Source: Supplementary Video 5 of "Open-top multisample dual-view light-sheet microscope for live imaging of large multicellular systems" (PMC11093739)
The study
The authors build a light-sheet microscope with two opposing detection objectives and two opposing illumination objectives, with samples held in open-top chambers, and use it for long live recordings of several kinds of large specimens, including organoids, gastruloids and Hydra.

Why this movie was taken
It is one of the example recordings made on different sample types. It shows two living mouse liver organoids side by side, one per panel; no drug or other perturbation is stated. Cyan is mg-GFP, which gives the membrane signal; magenta is H2B-mCherry, a histone label that marks nuclei. Each frame is a maximum intensity projection along z, so cells at different depths are overlaid. The printed clock (hh:mm:ss) runs from 00:00:00 to 51:20:00 over 309 frames, which works out at about 10 min per frame. Scale bar 50 µm. The text does not say whether the two organoids differ in age or culture conditions.

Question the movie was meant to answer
What do the overall form of liver organoids and their individual cells do over about two days, and can single cells be made out throughout?

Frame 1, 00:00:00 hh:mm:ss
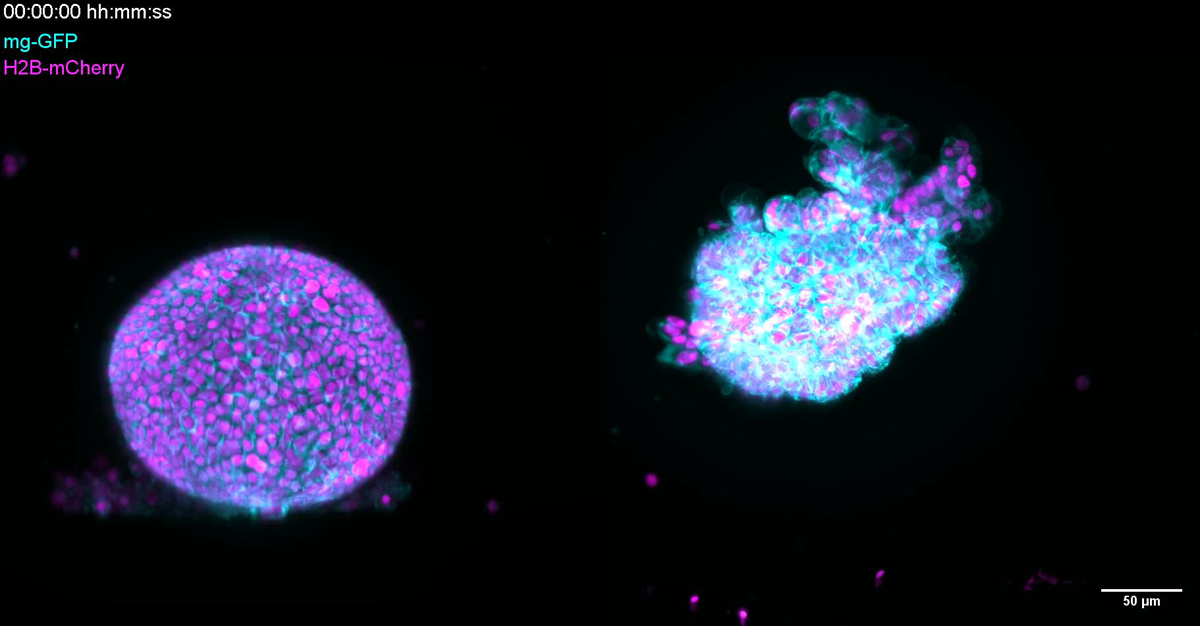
Two living mouse liver organoids begin the recording in very different states. Organoids of this kind, usually grown from bile duct or progenitor cells, typically form a single-layered polarised epithelium around a closed lumen. In other work, the cells pump ions and water inward, so luminal pressure stretches the wall while adhesion, actomyosin tension and cell division determine whether it holds, grows or folds. Here mg-GFP outlines the cell membranes and H2B-mCherry marks chromatin, so over two days the movie can follow organoid shape together with divisions, deaths and rearrangements of single cells.

The first organoid, about 190 µm across, is smooth and nearly round, with evenly spaced nuclei each framed by membrane. That fits a taut epithelium inflated around a lumen, although the projection hides the cavity itself. Loose nuclei and fragments at its base are probably shed or dying cells.

The second organoid is compact and lobed, its membranes crowded and bright and its nuclei overlapping, with clusters of rounded cells and thin-walled blisters bulging from its edge. It may be a collapsed, folded cyst or a thick multilayered mass; stacking of depths exaggerates the crowding and prevents a choice yet. The protruding clusters could be small buds or cells being extruded.

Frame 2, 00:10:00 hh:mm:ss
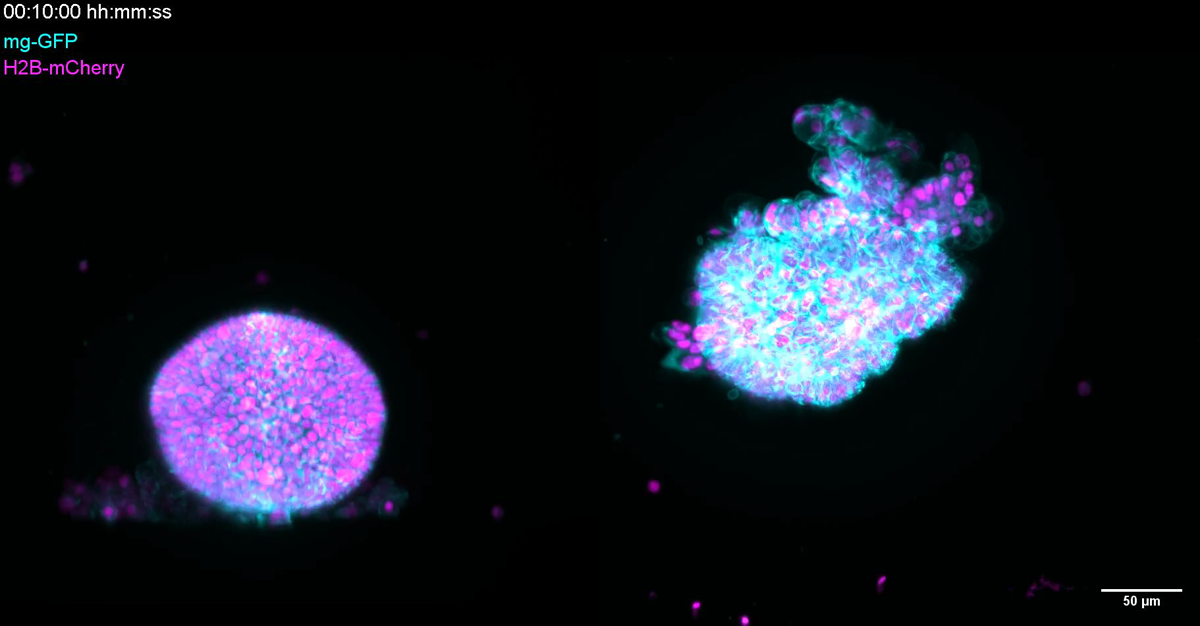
The first organoid has abruptly deflated, most likely because its epithelium opened briefly and let pressurised luminal fluid escape. Within ten minutes its width falls from about 190 to 145 µm and its height from about 165 to 125 µm, so if its depth shrank in proportion, roughly half its volume is gone. Its base stays anchored while the top and sides draw inward, and the outline remains smooth.

The nuclei pack closer together and the membranes between them crowd, so the cells seem to have been kept while the wall area shrank. Cell death is too slow to explain this. Stretched cells probably recoiled elastically, helped by actomyosin, becoming narrower and taller. This strengthens the case for a fluid-filled lumen under tension. No tear is visible, so rapid water loss across an intact wall remains possible.

The second organoid barely changes beyond slight shifts in its protruding clusters, as expected if little pressure is stored there.

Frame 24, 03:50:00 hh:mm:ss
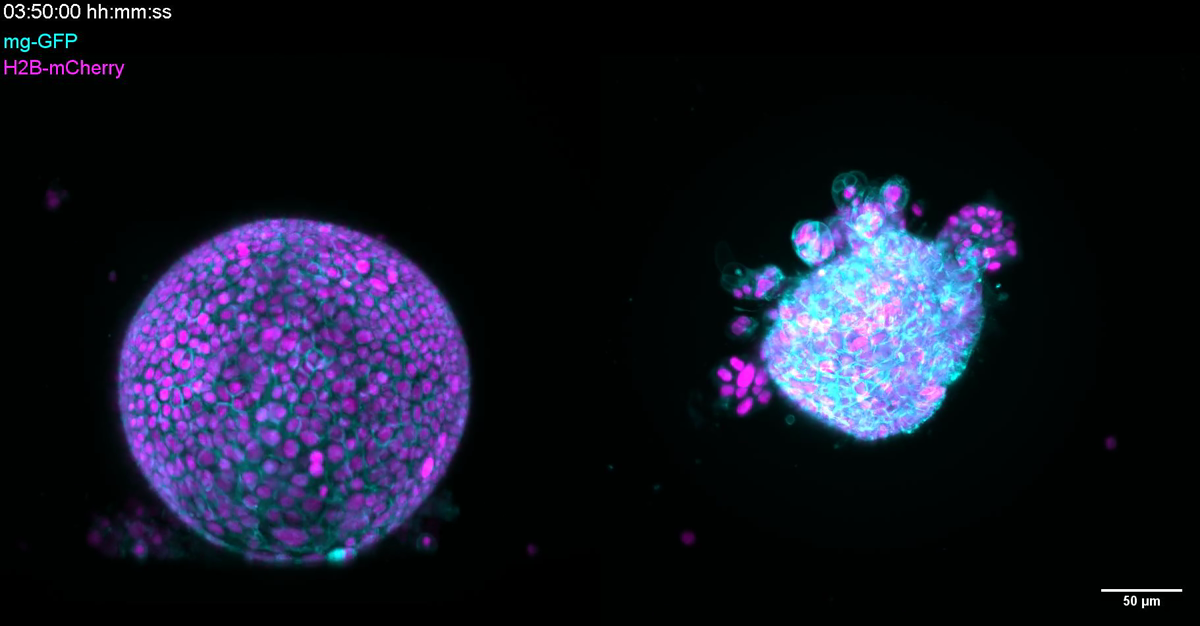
The first organoid refills with fluid and stretches its wall, but only after a second leak. It recovers from about 145 to 165 µm wide by 00:50, falls back to about 150 µm by 01:20, then expands without a visible setback to about 215 µm, larger than at the start. That is roughly a threefold rise in volume in 2.5 hours, too fast for cell division; epithelial ion pumping with water following probably drives it. Nuclei spread apart as membranes thin between them, so existing cells are flattening. Loss and rapid recovery favour a breach that reseals, although none is seen. The membrane-rich patch at the base might be the leak site or simply an attachment.

The second organoid compacts instead: its main mass narrows from about 165 to 135 µm and its lobes smooth into a rounder body, probably through cortical tension and cell adhesion, though rotation may contribute. Its edge clusters separate into distinct round groups, making expulsion of cells more plausible than growing buds.

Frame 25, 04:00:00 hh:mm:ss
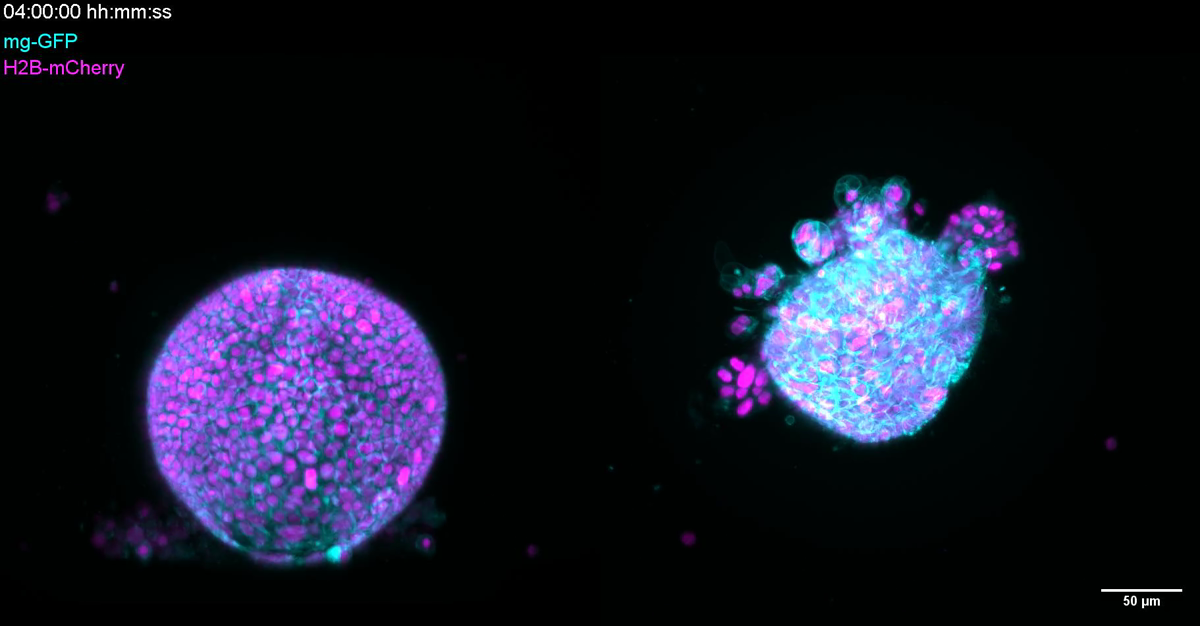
The first organoid vents fluid again, this time only partly. In ten minutes its width and height fall from about 220 to 185 µm, roughly a 40% volume loss if depth follows, leaving it near its starting size and well above the 145 µm of the first collapse. Probably a gap between cells opened under tension and resealed once pressure dropped, though the outflow may not be finished.

Landmark nuclei, including a bright pair low on the near face and an elongated one on the lower flank, persist while neighbours crowd together, so the same cells recoil rather than being lost. The base stays fixed and the lower flanks straighten toward it, showing that its attachment resists the retraction.

Leaks have now followed peaks of about 190, 165 and 220 µm, so no fixed size triggers them; the early second leak may reflect a freshly weakened wall that later strengthened.

The second organoid and its clusters are essentially unchanged.

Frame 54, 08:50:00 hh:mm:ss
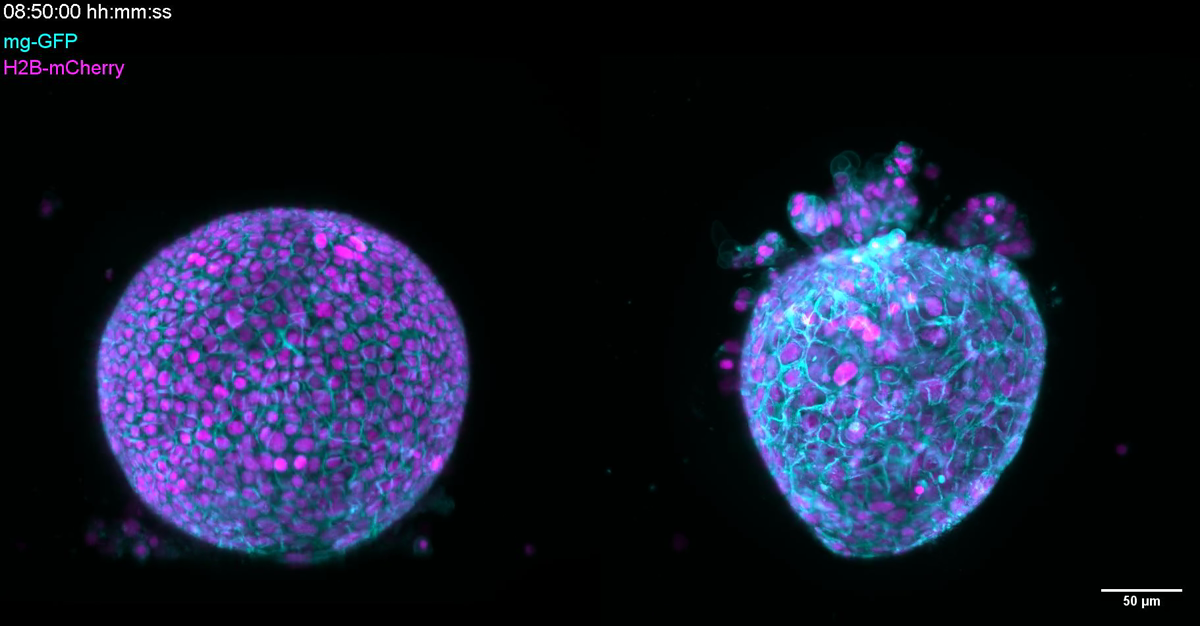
The second organoid inflates, which settles what it is: a hollow cyst that had been collapsed and folded. After staying compact until 04:50, its wall widens from about 135 to 180 µm by 06:20 and 200 µm by 08:10. Crowded membranes open into large polygons around well-separated nuclei, so existing cells are unfolding and flattening, probably as pumped ions draw water into the lumen. It already leaks as it fills: if depth follows, it abruptly loses about 20%, 33% and 14% of its volume at 06:50, 07:30 and 08:20, and at 07:30 its base and top retract together. The earlier smoothing may therefore have been deflation rather than adhesive compaction. Its edge clusters do not inflate with it, so they probably lie outside the lumen, as expelled cells would.

The first organoid leaks repeatedly before it grows. It falls from about 206 to 182 µm at 04:50, refills to 203 µm, then drops in steps to 165 µm by 06:10. It next swells without setback to 232 µm, a new maximum and about three times that volume. Its nuclei crowd, then spread again. The cysts leak and fill on separate schedules, arguing against a shared disturbance.

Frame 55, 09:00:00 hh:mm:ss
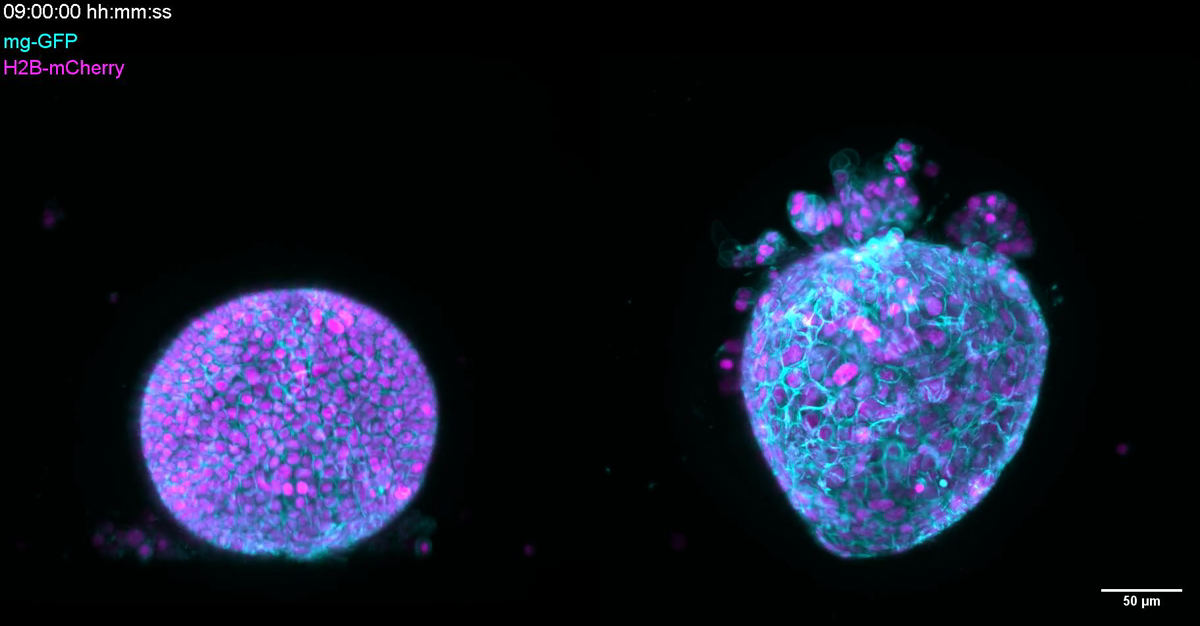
The first organoid vents again just after reaching its largest size, its deepest single loss since 00:10. In ten minutes its width falls from about 230 to 185 µm and its height from about 214 to 169 µm, so about half its volume is lost if depth follows. The most likely cause is again a brief opening between overstretched cells, though no gap is visible. Pancreas-derived organoids in other work also inflate, suddenly collapse and expand again, and were modelled as a shell that ruptures when neighbouring cells are pulled too far apart (PMC7903752).

The recoil is shared across the wall: the bright nuclear pair low on the near face and the group of large nuclei near the top both survive and draw together. Cells are therefore narrowing together, without folding or visible loss of a patch. The base holds while the top drops, so the wall shortens toward its attachment.

The organoid stops near 185 µm, as it did at 04:00 and 04:50, but the losses between 05:40 and 06:10 went on to 165 µm, so leaks do not reseal at one fixed size.

The second organoid keeps its size, further evidence that each cyst leaks independently.

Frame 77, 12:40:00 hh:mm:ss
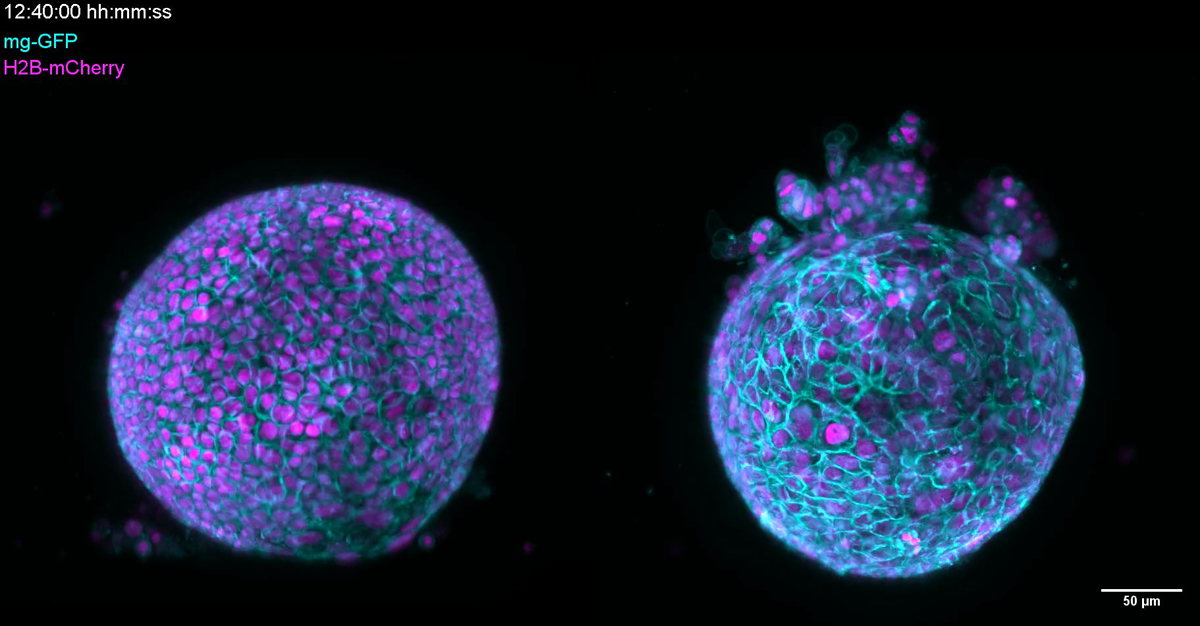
Both cysts refill after leaks, and the second now shows the first one's pump-and-vent behaviour. The first organoid swells from 185 to about 254 µm wide by 12:20, then loses just under a tenth of its volume at 12:40. Assuming depth follows, its volume grows at a nearly steady rate, as expected if the same cells keep pumping at similar output. The bright nuclear pair persists while nuclei spread apart, and the membrane-crowded patch at the base stretches out, so that patch was probably compacted wall more than a scar or leak site.

The second organoid vents at 09:10, 10:40 and 11:40, each within ten minutes, losing about 17%, 29% and 46% of its volume, and climbs back to about 234 µm wide between them; the last refill takes an hour. Quick recovery favours small, resealing leaks. Around 10:00 a bright clump of membrane and chromatin drops about 50 µm toward the base in half an hour past nuclei that hardly move. It is probably a dead cell sinking in the luminal fluid, which would support an open, liquid-filled lumen. The tapered base rounds out as pressure rises. Its outer clusters stay the same size, supporting their separation from the lumen.

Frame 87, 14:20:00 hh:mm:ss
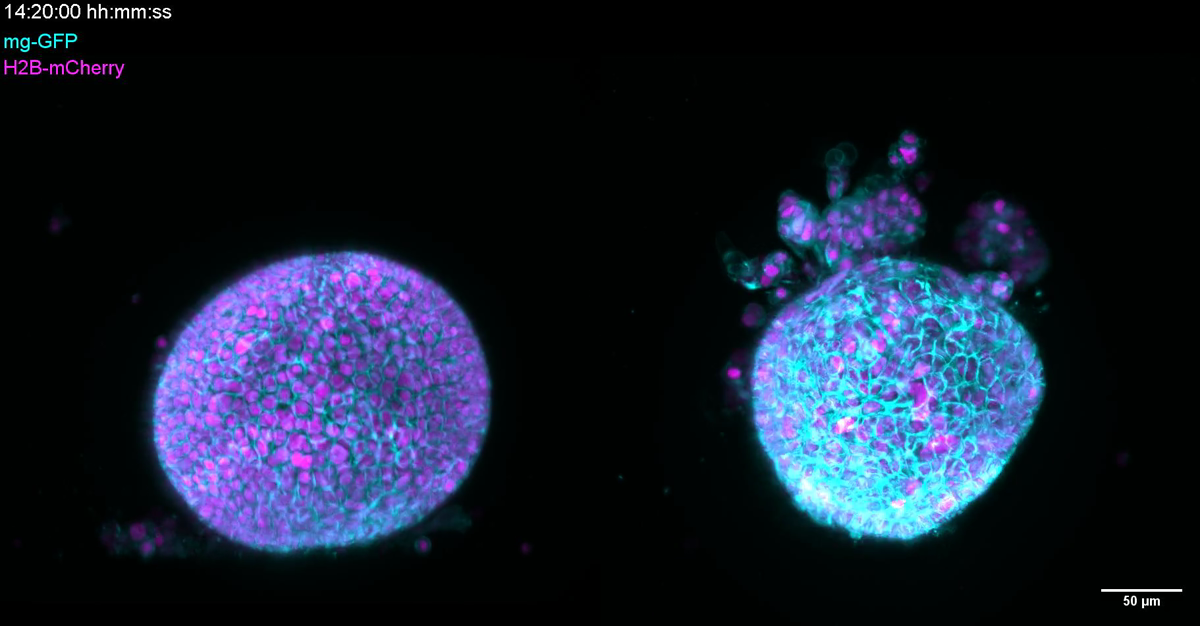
Both cysts vent again, the first with its largest collapse so far. Between 12:40 and 12:50 the first organoid's width falls from about 244 to 164 µm, roughly a 70% volume loss if depth follows, so even a loss this large takes no more than ten minutes. Cells at its rim now appear as tall, radially aligned stripes, the clearest support yet that stretched cells recoil into columns instead of being lost. The stripes fade as refilling spreads the nuclei again, reaching 211 µm wide by 14:20. Volume returns at about the same rate as in the previous refill, so pumping probably survives the collapse intact.

The second organoid loses about a quarter of its volume at 13:20, shrinking to 213 µm, and regains 234 µm by 14:10. In the next ten minutes it drops to 182 µm, losing about half its volume. Its membranes crowd and brighten, especially toward the retracting, tapering base. Its outer clusters descend slightly with the wall but do not shrink, so they are attached without sharing its lumen.

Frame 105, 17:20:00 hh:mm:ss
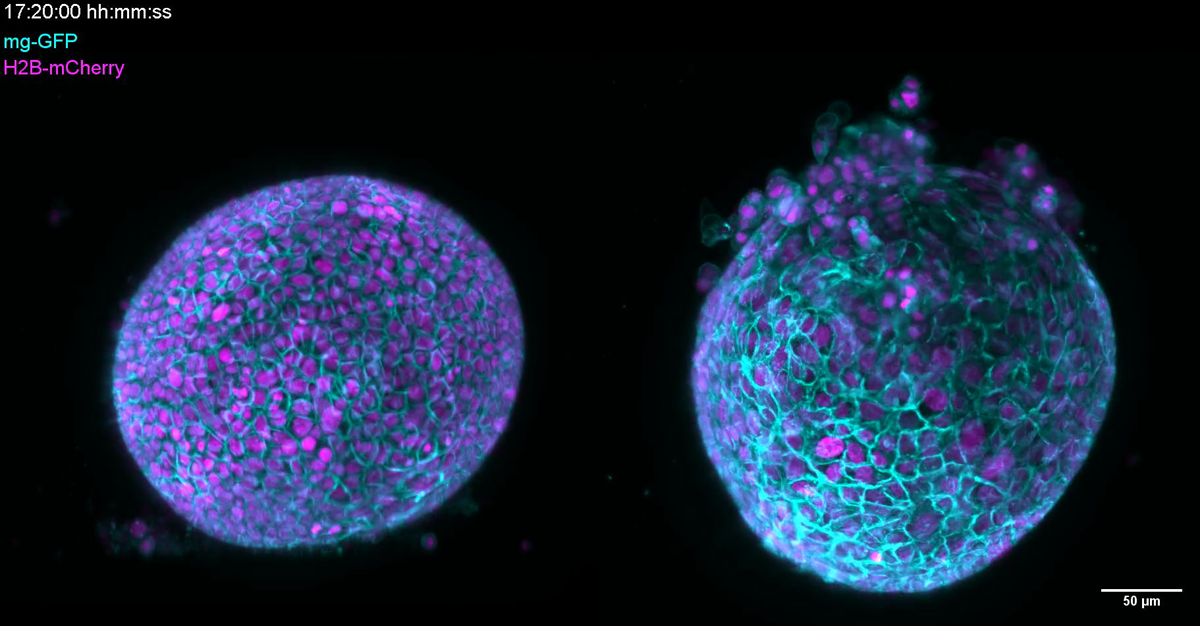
Both cysts refill without a visible collapse, and the second now overtakes the first. Its width rises from about 180 to 263 µm, a roughly threefold volume gain if depth follows, while the first goes from 210 to 255 µm, nearly doubling in volume. Volume climbs almost steadily in the first, consistent with constant ion pumping. The second gains about twice as much fluid per hour despite its similar wall area, so it probably pumps harder or leaks less. Its widening nearly stops in the last half hour, though its height still grows, so filling has not clearly ended.

In the second, the crowded membranes at the base open into broad polygons. A large bright nucleus on the near face persists as neighbours spread, so the same cells are flattening. The rising upper wall meets the outer clusters, whose cells spread along it without inflating, fitting attached tissue outside the lumen. Small, bright nuclear bodies near the top are probably dying cells.

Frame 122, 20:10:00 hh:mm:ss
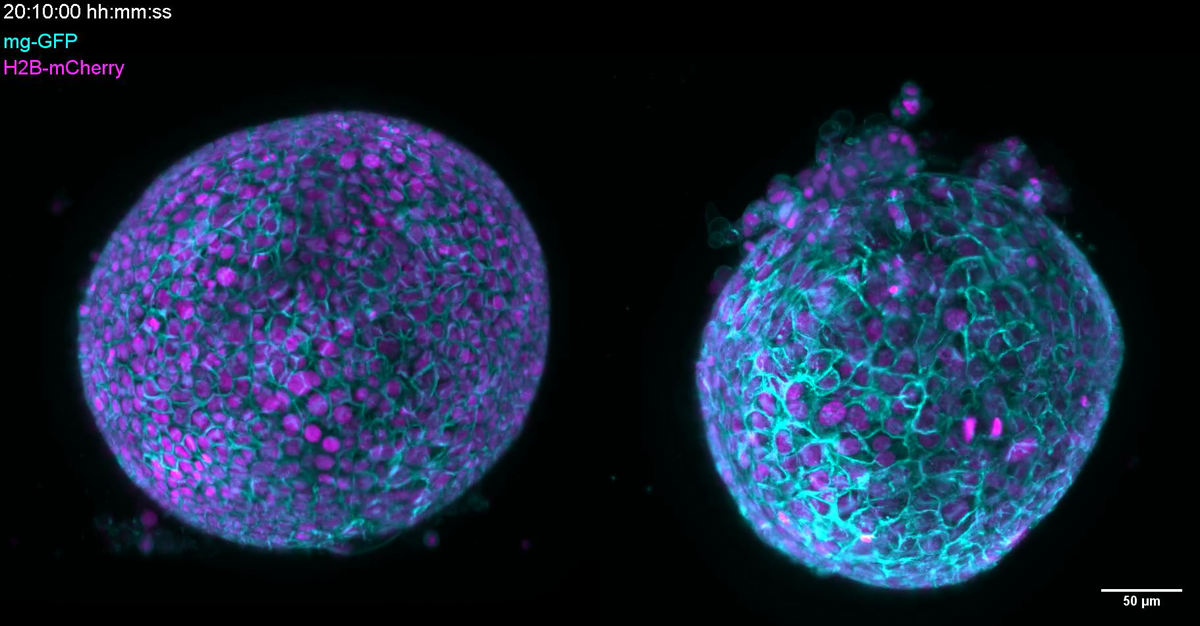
The second organoid empties abruptly and refills, while the first stretches without visible collapse to a new maximum. Between 17:20 and 17:30 the second's width falls from about 265 to 181 µm, roughly a 70% volume loss if depth follows, its largest so far; the top drops twice as far as the base rises. By 20:10 it has returned to about 267 µm. The large bright nucleus on its near face persists throughout, so the same wall recoils and is stretched again. The first widens from about 256 to 292 µm, well beyond its previous leak sizes, so its wall may now seal better or have more cells to share the strain.

Both cysts are adding cells. In the second, ragged condensed chromatin at 19:40 aligns as a plate by 19:50 and has separated into two parallel plates at 20:10, a clear anaphase; a smaller neighbour divides at 20:00. In the first, paired compact chromatin bodies on the near face between about 18:00 and 19:00 probably mark several divisions. Stretch promotes division in some epithelia, but these cases cannot show that here.

The second's upper wall withdraws from the outer clusters, which stay largely in place, so they are probably held more by surrounding gel than by the firm wall attachment I suggested.

